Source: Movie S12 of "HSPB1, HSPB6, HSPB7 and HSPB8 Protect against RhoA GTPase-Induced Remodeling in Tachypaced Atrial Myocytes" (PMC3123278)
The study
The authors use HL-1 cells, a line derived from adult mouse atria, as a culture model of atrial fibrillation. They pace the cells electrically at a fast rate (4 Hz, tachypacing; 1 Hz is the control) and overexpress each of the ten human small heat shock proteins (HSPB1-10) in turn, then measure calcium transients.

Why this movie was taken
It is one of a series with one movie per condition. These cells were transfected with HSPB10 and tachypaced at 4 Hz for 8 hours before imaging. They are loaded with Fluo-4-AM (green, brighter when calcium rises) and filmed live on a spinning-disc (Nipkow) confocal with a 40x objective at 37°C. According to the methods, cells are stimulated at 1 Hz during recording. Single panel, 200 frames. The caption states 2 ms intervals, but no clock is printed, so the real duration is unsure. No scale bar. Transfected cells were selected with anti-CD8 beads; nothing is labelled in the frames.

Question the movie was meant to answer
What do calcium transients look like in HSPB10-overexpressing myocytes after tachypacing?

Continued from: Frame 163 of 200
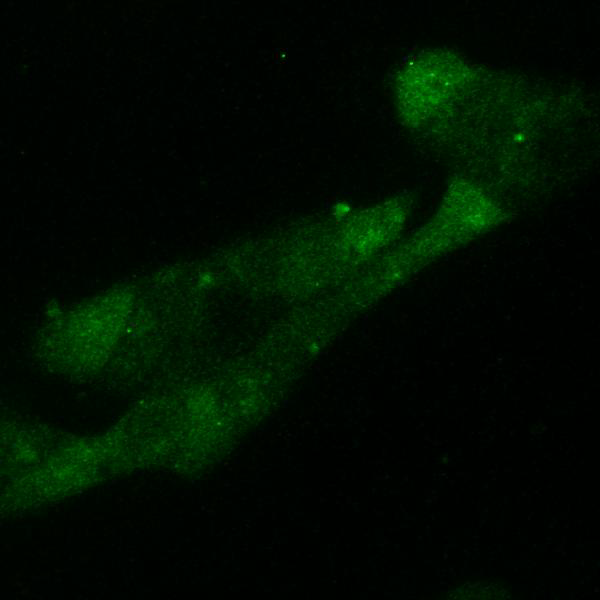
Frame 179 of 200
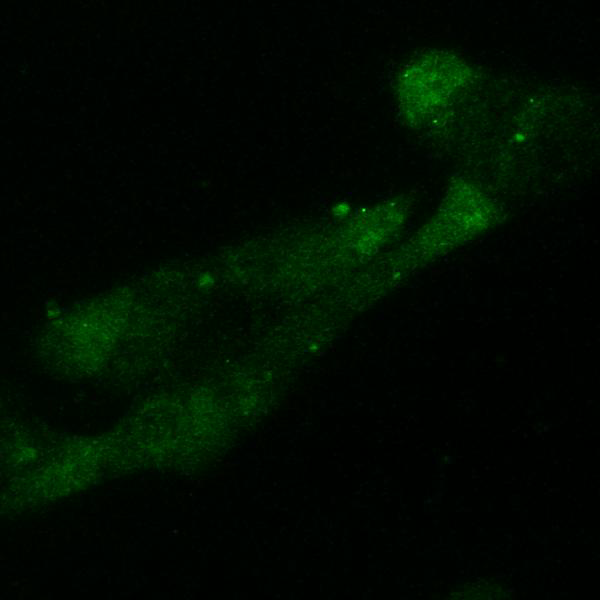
The myocytes clear most of the sixth transient. Fluo-4 falls smoothly to about 6% above rest by frame 179, leaving about a seventh of the rise; the apparent recovery near 174 is the shared flicker. The decline runs through the long tapered cell's shaft, the shorter cell's body, the broad lower cells, the flat cell and also the rounded cell, which is slow but nearly recovered. The marginal dots hold their signal, which argues against lamp dimming or bleaching.

At about 33 ms per frame, 179 is about 630 ms after the peak, reasonable for SERCA and the sodium-calcium exchanger to return cytosolic calcium toward rest. The flat cell reaches rest first, the shaft next, and the thicker bright bodies last.

Softened edges in the last frame fall at a low point of the flicker and need not mean relaxation. No new release interrupts the decline, so there is no sign of spontaneous or extra beats. The next paced release should begin near frame 188.

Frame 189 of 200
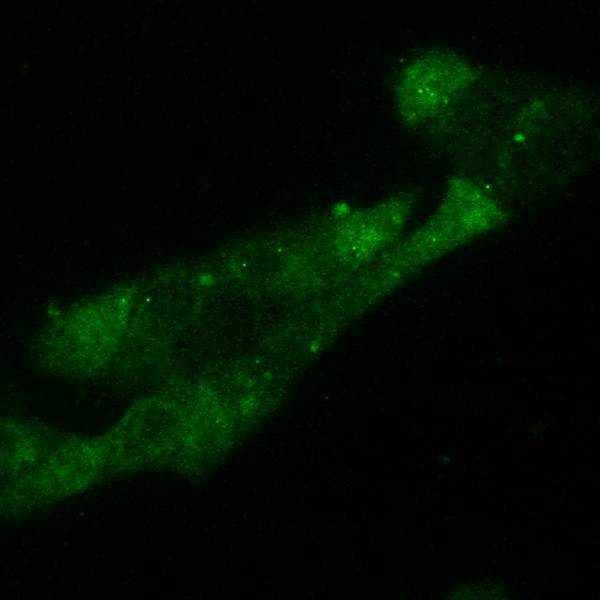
The myocytes fire the seventh paced calcium transient where the rhythm predicted it. They reach rest by frame 187, begin to rise at 188, and by 189 show about 70% of the full average rise in both tapered cells, the long shaft and the broad lower cells. The steep rise over about two frames, some 66 ms at 33 ms spacing, suits L-type entry triggering sarcoplasmic reticulum release.

The flat cell and the rounded cell again lag by about a frame and are only starting to rise. The separate cell below and the marginal dots gain little or nothing, so a brighter lamp is a poor explanation. The lower cell's dark oval again sits dim within a brighter rim.

Seven onsets from frame 8 onward, each 30 frames apart, show regular capture with no missed or extra beats, so 1 Hz pacing is the natural explanation. Excitation therefore still triggers release after tachypacing, but how much HSPB10 preserves still needs the controls.

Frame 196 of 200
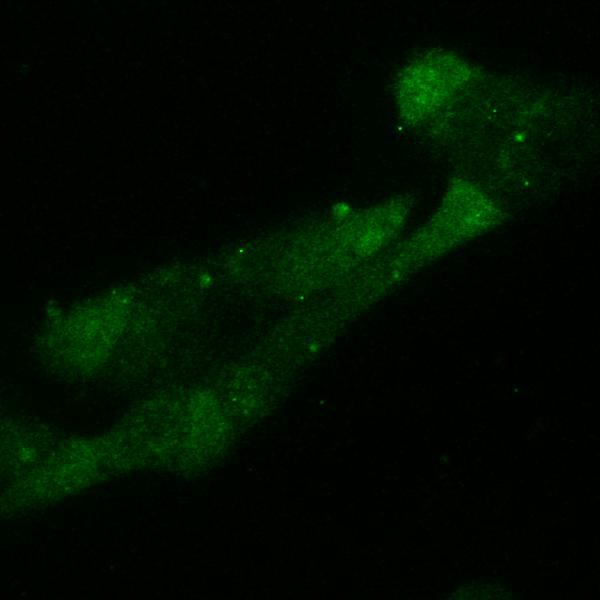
The myocytes reach the peak of the seventh release at about frame 191, roughly 36% above rest on average, slightly lower than the earlier peaks, and then clear it smoothly. By 196 about 60% of the rise remains. The apparent plateau to 194 and drop at 195 to 196 come from the shared flicker. At about 33 ms per frame, SERCA and the sodium-calcium exchanger have overtaken release within about 130 ms of its onset, as in the earlier beats.

The flat cell beside the rounded one is brighter than at 189 because it peaked a frame or so later, and it is already falling faster than its neighbours. The rounded cell holds its level, its usual slow course. The shorter tapered cell keeps its signal behind the tip as the thin tip fades, which fits slower clearance in a thick or nuclear region.

The lower cell's dark oval does not change measurably, so calcium entry there is unproven. The largest marginal dot changes little, which argues against lamp dimming. HSPB10's effect still needs the controls.

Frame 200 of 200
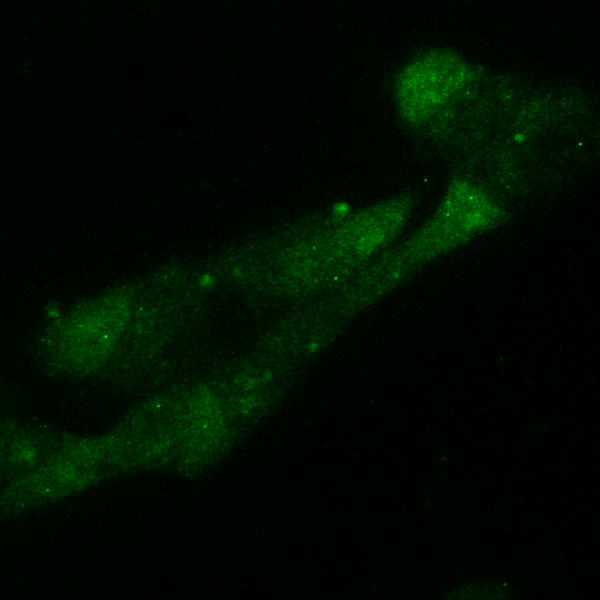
The myocytes keep clearing the seventh release, and the movie ends partway through recovery, with Fluo-4 about 17% above rest and a little over 40% of the rise left. The decline is smooth; the brighter frame 198 is the shared flicker. At about 33 ms per frame, 200 is about 400 ms after the rise began and 300 ms after its peak, so SERCA and the sodium-calcium exchanger would be partway through their work.

The oval behind the shorter cell's tip and a patch in the long cell's wide end stay brighter than their surroundings; if they are nuclei, calcium is leaving them later. The flat cell is again ahead of the others in recovery, and the rounded cell behind.

Overall, the movie shows seven regular, triggered releases after tachypacing, with no missed beats and no fall in resting signal. Each is modest, about 40% above rest on average, and takes about 300 ms to fall by half. Whether HSPB10 preserves the transient or leaves it blunted requires the control movies.

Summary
In an atrial myocyte, depolarisation opens L-type calcium channels, the entering calcium triggers ryanodine-receptor release, and SERCA and the sodium-calcium exchanger then clear the cytosol. This strand of HL-1 cells runs through that cycle seven times. Releases begin at frames 8, 38, 68, 98, 128, 158 and 188, exactly 30 frames apart, with none missed or added. Each peaks within about three frames at roughly 40% above rest (cell average), falls by half about nine frames after the peak, and returns to the same resting level. A shared flicker, about 8% either way on a four-frame cycle, rides on every trace; the separate cell and the marginal dots show it with little or no beat.

If the rhythm follows 1 Hz pulses, frames are about 33 ms apart and the movie lasts about 6.6 s; at the stated 2 ms the cells would beat near 17 Hz. The normally paced, tachypaced, HSPB1, HSPB6 and HSPB9 movies also repeat about every 30 frames, with beats starting at different frames, so pacing explains the rhythm better than compression does.

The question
HSPB10-overexpressing myocytes still give a regular transient for every pulse after tachypacing, but it is small and slow. The average peak is about 1.4 times rest, compared with about 2.8 in the normally paced (1 Hz) movie and 1.3 in the tachypaced one; HSPB1 and HSPB6 movies reach about 1.7, and HSPB9 1.2. The fall to half takes about nine frames (300 ms), as with tachypacing alone and HSPB9, against about six (200 ms) for normal pacing, HSPB1 and HSPB6. By both measures this strand resembles unprotected tachypaced cells, so the movie gives no sign that HSPB10 preserves the transient. This is one field per condition, with a non-ratiometric dye, some saturated areas in other movies, and no label to confirm expression in each cell. Reviews report protection in this model by HSPB1, HSPB6, HSPB7 and HSPB8 but not the other small heat shock proteins (PMC5465041, PMC4446279), though they cite overlapping work.

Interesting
1. The rounded cell and the flat cell beside it start to rise about one frame (33 ms) after the rest of the strand in all seven beats. A weak gap junction or slower triggering could explain it, and tachypacing might promote either. I am confident of the delay, not the cause. Fast voltage and calcium imaging across that contact, with connexin staining and a gap-junction blocker, would test it.

2. Neighbours differ strongly in response: the flat cell's cytosol rises about 75% and recovers fastest, the rounded cell rises about 18% and recovers slowly, and the separate cell does not respond. Thickness, dye load, injury or different HSPB10 levels could explain this. I am confident of the difference, not the cause. Ratiometric imaging followed by HSPB10 staining of the same cells would test it. No clear contraction accompanies the beats: marginal dots and cell tips shift by less than about one pixel, too little to judge whether the contractile apparatus works.

3. Bright patches in several cells, including the oval behind the shorter tapered cell's tip and the long cell's wide end, take about 13 to 15 frames to fall by half, against about 7 in the thin shaft. If they are nuclei, this matches the delayed, slower nuclear transient of ventricular myocytes (PMC6373492) and could influence calcium-dependent transcription during remodelling. The dark oval in a broad lower cell hardly responds, so it may be a dye-poor nucleus or another space. Confidence is moderate for the slow decay and low for identity. A nuclear stain with nuclear and cytosolic calcium sensors would test it.

